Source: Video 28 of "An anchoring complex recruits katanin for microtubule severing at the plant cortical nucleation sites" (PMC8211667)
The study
The authors image living Arabidopsis thaliana cells to ask how katanin, an enzyme that cuts microtubules, is directed to particular places on the microtubule array at the cell cortex, and whether the proteins Msd1 and Wdr8 play a part.

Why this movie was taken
It follows a place where one cortical microtubule crosses another in a wdr8 mutant cell; the preceding movie is probably the wild-type counterpart (inferred from the text and movie order). Interphase pavement cell of a cotyledon, time-lapse confocal, single panel. Green: microtubules (mCherry-TUB6). Magenta: katanin catalytic subunit (GFP-KTN1). Arrowheads mark the followed site, open or filled for the authors' reading of katanin as absent or present. Arrows mark microtubule ends: yellow and white for plus ends, blue for minus ends. The printed clock runs from -30 to 264 s, about 2 s per frame; zero is set at the crossover. Scale bar 2 µm.

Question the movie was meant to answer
In a cell lacking Wdr8, does the katanin signal at a microtubule crossover change over time, and what happens to the microtubules there?

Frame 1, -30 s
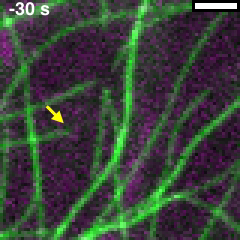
Beneath the plasma membrane of this cotyledon pavement cell, microtubules form a flat interphase array with no central organizer, built from polymers that mostly grow and shrink at their plus ends while staying attached to the cortex. When a growing plus end meets another microtubule steeply, it may pass over it and form a crossover. In plant cells generally, katanin is recruited to many such crossovers and cuts, usually, the newer overlying microtubule. The cut leaves a new plus end, which can shrink or regrow, and a new minus end, so severing can remove discordant polymers or multiply them. This cell lacks Wdr8, so the test is whether KTN1 still reaches a crossover, how long it stays, and whether a cut follows.

The crossover does not exist yet. The marked plus end belongs to a faint, probably single microtubule that has already passed one brighter, steeply oriented microtubule and ends in open cortex, short of a thin microtubule and, beyond it, a much brighter one that is probably a bundle. Either could become the crossing partner. KTN1 is diffuse, with broad hazy patches elsewhere but no distinct spot at the tip or ahead of it, as expected before contact. Whether the tip is growing cannot be judged from one frame.

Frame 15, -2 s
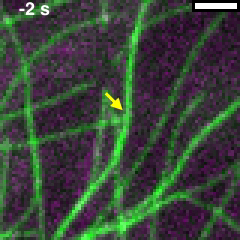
The marked microtubule is growing by adding tubulin at its plus end, which settles the question left open at the first frame. Its tip advances about 2.5-3 µm in 28 s, roughly 5-6 µm/min and typical of plant cortical microtubules, so loss of Wdr8 has not visibly stalled this end. The tip passes the thin microtubule at about -12 s without a clear pause, bending or shrinkage, and now touches the bright, probably bundled neighbour. Since zero follows in 2 s, this bundle is probably the crossing partner. The steep contact favours crossing over zippering alongside, the usual outcome at shallow angles.

KTN1 is raised around the top of the thin microtubule for about 20 s, from -26 to -6 s, so it appears well before the tip arrives and fades after the tip has passed. That timing and its hazy, shifting shape suggest drifting cytoplasmic protein rather than recruitment to a crossover. No distinct KTN1 spot marks the tip or its contact with the bundle, and the growing microtubule remains continuous behind its tip.

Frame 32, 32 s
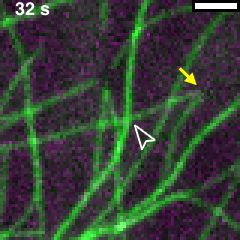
The growing plus end crosses the bundle by 4 s and keeps elongating, so the predicted crossover now exists. It reaches the next, thinner microtubule at about 20 s and passes it by 26 s, adding roughly 3.5-4 µm since -2 s (6-7 µm/min). The encounter therefore did not trigger catastrophe or obvious stalling. KTN1 forms no distinct spot at the followed crossover over these 32 s, and the new microtubule remains continuous through it: neither recruitment nor severing is evident yet.

KTN1 can still concentrate locally in this wdr8 cell. A compact spot occupies a junction of the lower bundles from about 6 to 16 s and is gone by 20 s. A thin microtubule leaving that junction disappears by 22 s, but it shortens toward the junction from its far end. It therefore probably depolymerized back from beyond the field, and KTN1 left as the junction was lost; no cut at the spot is seen. Elsewhere, another microtubule shrinks back within about 16 s, then slightly regrows, with no KTN1 spot evident, consistent with ordinary dynamic instability.

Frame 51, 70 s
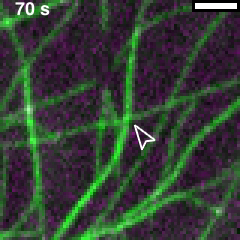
The followed crossover persists intact for over a minute: its plus end keeps growing at roughly 5-6 µm/min and leaves the field by 58 s, with no distinct KTN1 spot at the crossing and the polymer continuous through it at 70 s. In this wdr8 cell, then, katanin has not been visibly recruited here.

Nevertheless, KTN1 does concentrate elsewhere. On the lower bundle, about 2 µm from the junction it visited earlier, it gathers from about 38 s, holds a bright, compact spot from 42 to 62 s and is gone by 64 s. A thin branch running from the followed bundle down to that spot is whole at 58 s, is lost first next to KTN1 at 60 s and is gone back to the bundle by 62 s. Katanin therefore probably cut it, exposing a plus end that shrank away within about 4 s, and the enzyme left afterward, although no gap is resolved. From 66 s the branch begins to regrow from the bundle, so that end was rescued.

KTN1 also appears at a crossover on the left bundle from 62 s and is still weakly present at 70 s, without a cut, and briefly at a crossover beyond the lower bundle at 64-68 s. Losing Wdr8 therefore does not abolish local recruitment or, probably, severing; how often each occurs cannot be judged from one cell.

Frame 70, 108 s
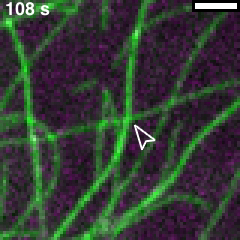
Katanin now probably cuts a neighbouring crossover, while the followed one stays intact. On the left bundle, KTN1 dips at 74-78 s, returns at 80 s, holds a compact spot from 84 to 100 s and is faint by 102 s. The thin microtubule extending from that crossing stays joined until about 98 s, but by 102 s only a detached remnant remains. The end facing the bundle retreats about 2 µm in some 6 s (roughly 20 µm/min) while the far end barely moves, as expected if cutting exposed a plus end that shrank from an anchored minus end. KTN1 thus leaves as the gap opens.

KTN1 also occupies the right-hand junction of the lower bundles at 84-94 s, close to its first site, with no clear cut. The branch lost at 62 s meanwhile regrows from the followed bundle at about 5 µm/min and reaches the lower bundle again by about 98 s. Between the crossings, a microtubule that had grown out of the left bundle to lie against the followed one disappears there after 86 s, and a curved microtubule is almost whole by 96 s. This is too fast for ordinary growth, so the same polymer probably swung away and settled on the cortex.

At the followed crossover, KTN1 remains undetectable and both polymers continuous at 108 s, showing that its absence is local rather than cell-wide.

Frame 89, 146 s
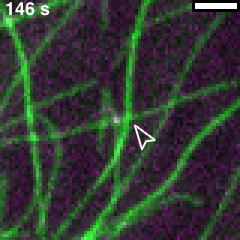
The left-bundle crossing rebuilds. The remnant's bundle-facing end pauses until about 112 s, then regrows at roughly 4-5 µm/min and reaches the bundle by about 136-140 s while its far end stays put. This supports the earlier reading of an exposed plus end that shrank and was then rescued.

At the followed crossover, both microtubules remain continuous and KTN1 still forms no spot exactly at the crossing. About 0.5 µm away, where the upper part of the regrown branch meets the followed microtubule, a KTN1 spot flashes at 128-130 s and returns more compactly by 144-146 s. Katanin can therefore bind close by, but no cut has followed yet.

KTN1 also flashes near where that branch meets the bundle (138-142 s) and at a distant junction on the left bundle (134-144 s), without a visible cut. The bundle's lower stretch thins, but loss starts at its far end at about 133 s, before the flash, and moves up toward the crossing: a polymer is depolymerizing from its plus end rather than being cut at the KTN1 site. Another thin microtubule, which had continued along this bundle, shrinks back at over 20 µm/min to its crossing with the followed microtubule by 114 s, pauses there and regrows from about 130 s. A third disappears by 130 s. Neither loss follows a clear KTN1 spot.

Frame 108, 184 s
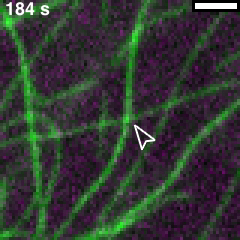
Katanin at the neighbouring site 0.5 µm away returns once more, but the microtubule there is probably lost by depolymerization from its far end rather than by a cut. The KTN1 spot seen at 146 s weakens by 150-158 s, peaks again at 162-166 s and is essentially gone by 170 s. The branch between the bundle and the lower bundle begins to disappear at its lower end at about 164 s and is gone up to the bundle by 168-170 s. Its upper part, passing through the KTN1 site, stays whole until 174 s and disappears by 178 s. This order fits one plus end retreating at roughly 20 µm/min from the lower bundle, under the followed bundle and through the KTN1 site, although overlap with the bundle hides part of the path and KTN1's role in triggering the catastrophe cannot be excluded.

The bundle's other lower arm brightens progressively downward, probably as a plus end grows along an existing polymer. The separate steep microtubule that had been regrowing from its crossing with the followed one reaches the bundle by about 162 s, then is lost at 182-184 s.

At the followed crossover itself, KTN1 is at most faint (around 174-178 s) and both microtubules remain continuous three minutes after crossing, despite katanin binding close by.

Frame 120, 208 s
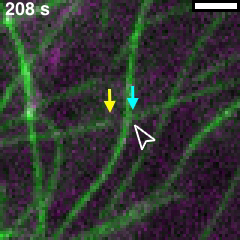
Katanin finally reaches the followed crossover and cuts there, more than three minutes after the microtubules crossed. A compact KTN1 spot appears at 186 s, strengthens to 192 s, lasts through 204 s and is gone by 208 s. The crossing microtubule appears continuous at 192 s, but by 196 s a gap begins to open on one side of the bundle while KTN1 is still there, so severing comes first and release follows.

Because this microtubule originally grew across the bundle, the piece on its side of origin carries the new plus end. That end retreats slowly, to about 0.7-0.9 µm from the bundle by 208 s. The new minus end stays close to the crossing. The bundle remains continuous, so the later-arriving microtubule was the one cut.

The earlier non-recruitment was therefore a delay: Wdr8 is not strictly required for recruitment or severing at this crossover. Its loss need not explain the wait either. In the preceding movie, probably the wild-type counterpart, KTN1 flickers at the crossover from about 160 s, settles at 182-194 s and the crossing microtubule is cut by 196 s. In other Arabidopsis work, katanin reaches crossovers without the Msd1-Wdr8 complex, which it needs at nucleation sites (PMC10095862).

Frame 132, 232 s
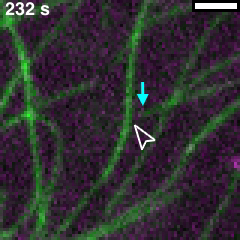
The two ends made by katanin now behave very differently, which confirms a real cut. The new plus end depolymerizes: it retreats at roughly 6-9 µm/min until 220 s, jumps back about 1.5 µm in the next 4 s (over 20 µm/min), and by 228 s the whole piece on the side of origin has vanished past the left bundle. The slow initial retreat was therefore a prelude to full catastrophe without rescue, unlike the neighbouring remnant that regrew. The new minus end holds beside the bundle until about 216 s, then erodes only about 0.5 µm by 232 s. Exposed GDP-tubulin explains rapid plus-end loss; minus ends are intrinsically less dynamic, and proteins not labelled here may slow this one.

KTN1 does not return to the followed site, as expected once the crossover is gone. The bundle persists through the crossing, but its lower stretch thins upward between about 224 and 232 s, probably because the polymer that had grown along it is shrinking back.

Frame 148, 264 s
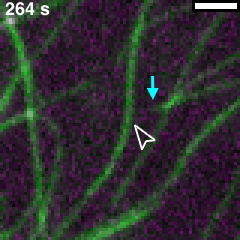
The microtubule piece beyond the crossing keeps losing tubulin from its new minus end, slowly and without rescue. This end retreats about 0.5 µm in 32 s, roughly 1 µm/min, widening its separation from the bundle. In other Arabidopsis cells, minus ends shrink slowly, in part because SPIRAL2 protects them. If the unseen plus end is still growing, this piece is now treadmilling away.

KTN1 does not reappear at the followed site. At the junction just beyond the minus end, weak KTN1 overlap around 238-254 s brings no resolved cut.

The bundle's lower stretch brightens downward again by about 1 µm, so the polymer that shrank there was probably rescued. A strand along the lower bundle shortens by about 1.5-2 µm, mostly after 242 s, without a preceding KTN1 spot, consistent with ordinary depolymerization.

Overall, this wdr8 crossover recruited katanin about three minutes after crossing and was cut once, sparing the bundle. The preceding movie, probably wild type, shows nearly the same wait and outcome, so this pair gives no sign that Wdr8 speeds katanin to crossovers; comparing many crossovers would be needed to exclude a smaller effect.

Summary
Cortical microtubules grow and shrink mainly at their plus ends, and katanin reshapes their array by cutting some crossovers. In this wdr8 pavement cell, a growing microtubule (about 5-7 µm/min) crosses a bright bundle at 0-4 s, passes another microtubule by 26 s and leaves the field by 58 s. The crossover then stays intact without a distinct KTN1 spot for about three minutes. Elsewhere, KTN1 gathers briefly and two cuts are probable: on the lower bundle (KTN1 at 40-62 s, branch lost at 60-62 s) and at the left-bundle crossing (84-102 s). At a site 0.5 µm from the followed crossover KTN1 visits repeatedly (128-166 s), but the microtubule there later disappears from its far end. KTN1 occupies the followed crossover from about 186 to 204 s. A gap opens by 196 s, cutting the later-arriving microtubule and sparing the bundle. The new plus end retreats, then collapses by 228 s, removing the piece on the side of origin. The new minus end erodes about 1 µm/min through 264 s, leaving the far piece in place.

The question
Yes: KTN1 at the followed crossover changes from undetectable (32, 146 s) to a compact spot (about 186-204 s), then to absent (208 s). The microtubules stay crossed until the later-arriving one is severed by about 196 s. Its new plus end depolymerizes, while its minus end shortens slowly (208, 264 s). The movie answers this clearly for one crossover: without Wdr8, katanin can still arrive, cut and leave. The long wait is not evidence of a defect: in the preceding movie, probably wild type, KTN1 settles at the crossover 182-194 s after crossing and the cut follows by 196 s. In other work, katanin needs Msd1-Wdr8 at nucleation sites but not at crossovers (PMC10095862). One event per genotype cannot exclude a small effect, and weak, early KTN1 binding may have escaped detection.

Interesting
1. KTN1 visits some sites more than once, with or without a cut: the left-bundle crossing (62-72, then 80-102 s, probable cut) and the nearby site (128-130, 144-148, then 162-166 s, no cut seen). Some katanin assemblies may be too small or short-lived to sever. Repeated visits are fairly clear, the cause a guess. Measure spot intensity and dwell time against cutting in both genotypes.

2. Shrinking ends stop and regrow at crossings: a branch at the followed bundle (62-66 s) and a thin microtubule at its crossing with the followed one (114-130 s). Lattice repair at crossings might leave rescue-promoting tubulin there. The stops are fairly secure, the cause speculative, and the followed end later passes its left-bundle crossing without rescue. Map rescue positions against crossovers in many cells, in wild type and in a katanin mutant.

3. New plus ends meet different fates: the left-bundle remnant shrinks, pauses and regrows to the bundle by about 136-140 s, and the lower branch regrows after its probable cut, whereas the followed end collapses. Local rescue factors could decide whether cutting removes or preserves a microtubule; CLASP does this under blue light in other Arabidopsis cells (PMC10095862). The contrast is fairly secure, the cause here unknown. Image labelled CLASP and compare rescue frequencies in clasp mutants.

